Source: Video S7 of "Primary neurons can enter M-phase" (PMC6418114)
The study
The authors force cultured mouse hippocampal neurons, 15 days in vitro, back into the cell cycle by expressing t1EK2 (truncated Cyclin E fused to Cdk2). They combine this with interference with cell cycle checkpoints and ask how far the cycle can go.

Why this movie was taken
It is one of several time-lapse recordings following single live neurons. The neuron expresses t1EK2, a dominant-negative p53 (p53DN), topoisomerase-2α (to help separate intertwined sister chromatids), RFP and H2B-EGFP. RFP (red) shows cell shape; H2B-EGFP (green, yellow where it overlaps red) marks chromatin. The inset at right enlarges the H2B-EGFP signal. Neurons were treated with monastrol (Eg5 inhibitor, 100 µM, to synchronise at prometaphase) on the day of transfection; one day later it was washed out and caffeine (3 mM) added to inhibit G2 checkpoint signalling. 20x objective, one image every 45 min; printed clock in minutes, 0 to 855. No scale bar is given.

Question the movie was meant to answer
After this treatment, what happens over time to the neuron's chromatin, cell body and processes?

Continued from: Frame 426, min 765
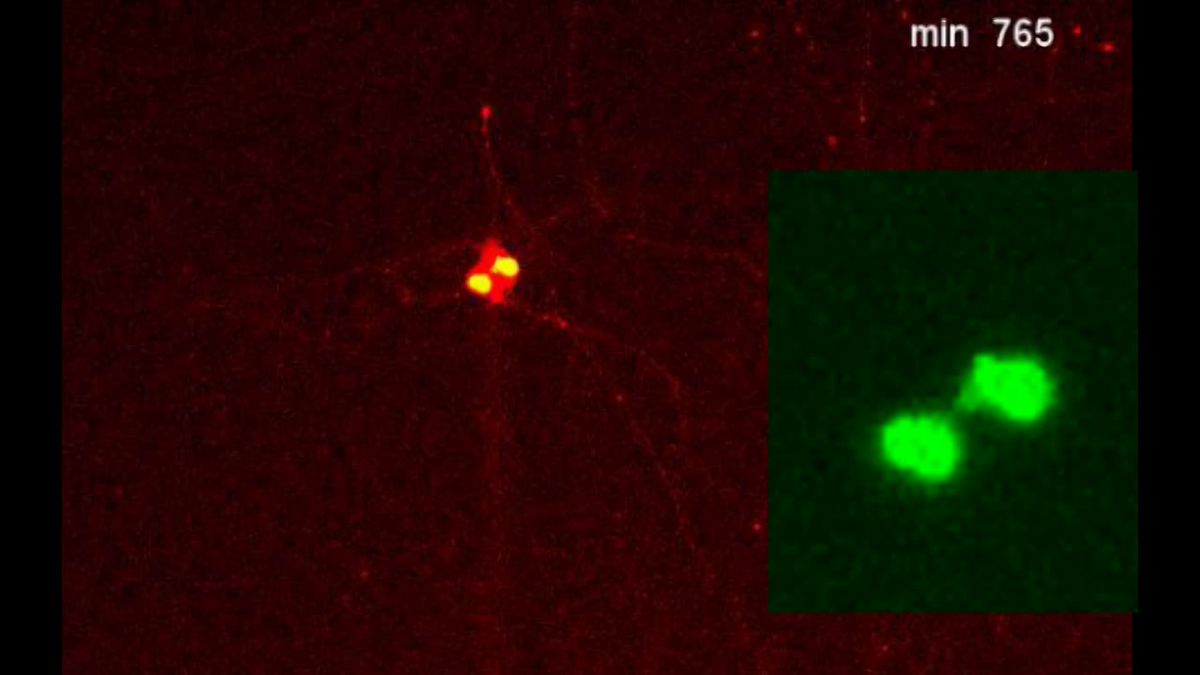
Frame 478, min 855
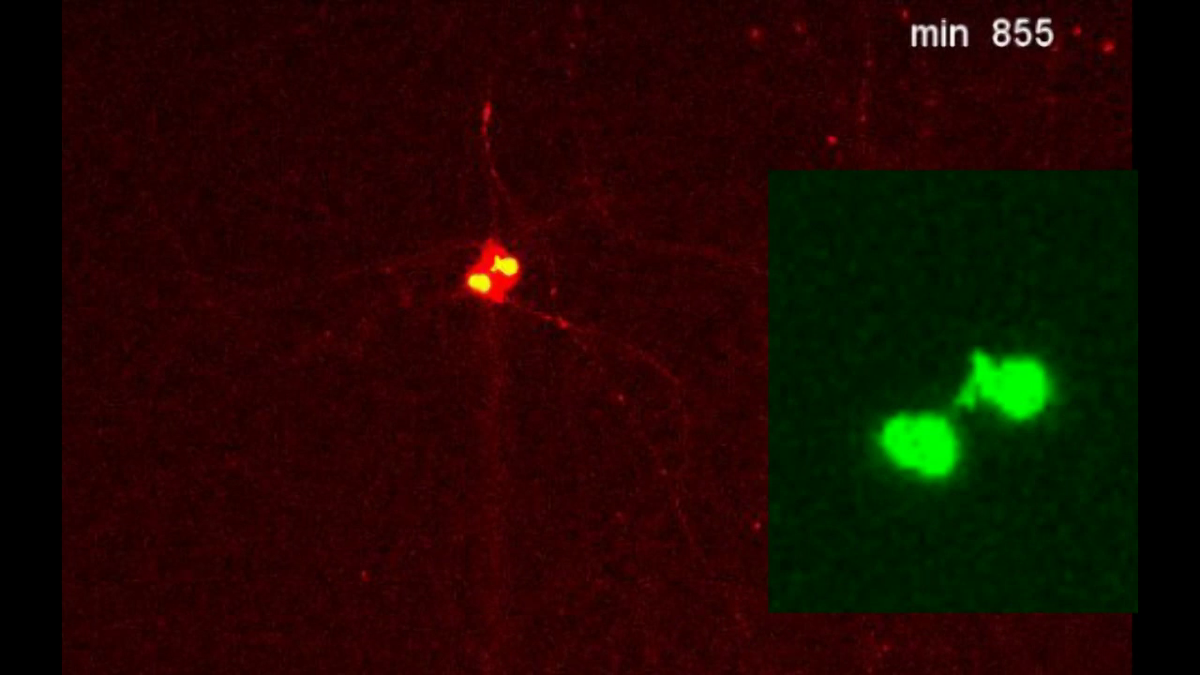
The neuron ends the recording with its chromatin in two compact masses that have stopped separating inside one undivided soma. Between min 765 and 855 the spacing holds, and the H2B-EGFP stub still points at the mass near the base of the long process without clearly reaching it. The gap persists as the stub sharpens, which strengthens the case that the main bridge has parted, though a thread too thin to resolve could remain.

The stub's parent mass rounds up and leaves a forked arm on the side facing its partner, attached by a neck. These are probably lagging chromosomes or recoiled bridge chromatin not gathered into the main cluster. Its persistence argues against a clean anaphase. Slow death remains possible, but in another neuron of this study that died after entering M phase, chromatin broke into several small balls within about 90 minutes and the neurites fragmented; neither is seen here. Neither mass swells, and saturated signal hides any modest decondensation, so nuclear re-formation is unproven.

The soma shows no furrow, so cytokinesis is not seen. This is a binucleate-like arrangement, and in fly photoreceptor neurons that re-enter the cycle, nuclei also separate without cytokinesis (PMC3510051). The main neurites persist. Over 14 hours, chromatin was partitioned, but equal sister segregation and cell division were not demonstrated.

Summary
T1EK2 supplies Cyclin E/Cdk2 activity to drive a postmitotic neuron into the cycle. p53DN blunts arrest and death, caffeine should release G2 checkpoint signalling, and extra topoisomerase-2α should untangle sister DNA. Monastrol washout frees Eg5 to push spindle poles apart.

The neuron began with a lobed, condensed H2B-EGFP clump resembling prometaphase chromosomes (min 00). After two softly focused images (min 45 and 90), it had lengthened into a two-lobed mass by min 135. Its waist narrowed as the lobes moved apart, and by min 405 two similar masses were joined by a beaded bridge. Over the same period the soma became smaller in outline, so the chromatin grew from about half to about 86% of its extent along this axis. The masses then barely moved apart. The bridge persisted past min 675, was nearly gone by min 720 and had probably parted by min 765–855, leaving a forked arm on one mass. Slow, bridged separation suggests entangled or cohesive sisters pulled by weak force, or halted near the soma's edges, though no spindle was labelled. Throughout, the soma stayed undivided and kept its main neurites.

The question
The movie answers partly. The chromatin changed from one condensed clump (min 00) to an elongated mass (min 135), a bridged pair (min 405 to 720) and two compact, apparently separate masses (min 855). This resembles a very slow, faulty anaphase ending in one cell with two chromatin bodies, and the authors' own legend calls it anaphase with binucleation. The soma shrank somewhat but formed no furrow; cytokinesis was not seen. The main processes survived with varicosities and slight shortening of one, while a fine beaded branch became visible beside the long process. The frames cannot show whether sisters were shared equally, whether a spindle did the pulling, or whether a thread remains. The masses never swelled, and saturated signal hides decondensation, so true nuclei are unproven. Slow death is possible, but the ball-like chromatin fragments and broken neurites of a dying M-phase neuron in the same study (Video S5) did not appear.

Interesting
First, the chromatin bridge lasted over five hours (min 405 to at least 720), then faded without the masses moving farther apart. Linked DNA may have been resolved or broken locally rather than pulled apart by spindle elongation. Confidence is moderate. Staining for PICH, γH2AX and cohesin, and varying topoisomerase-2α, would test this.

Second, separation slowed as the masses neared opposite edges of a soma that did not elongate. Cell size or a stiff cortex may have limited segregation and prevented a furrow. The geometry is clear in this projection; the cause is a guess. Membrane, tubulin and anillin imaging, with comparison to neurons whose somata elongate, could test it. A cyclin B1 reporter and lamin B1 imaging would show whether the compact masses had left mitosis.

Third, main neurites persisted while chromatin was partitioned, although one remained varicose. Stable neurite microtubules may resist mitotic remodelling and perhaps limit tubulin for the spindle. Persistence is clear; the mechanism is a guess. Live tubulin and EB3 imaging, with mild neurite microtubule destabilisation, could test it.

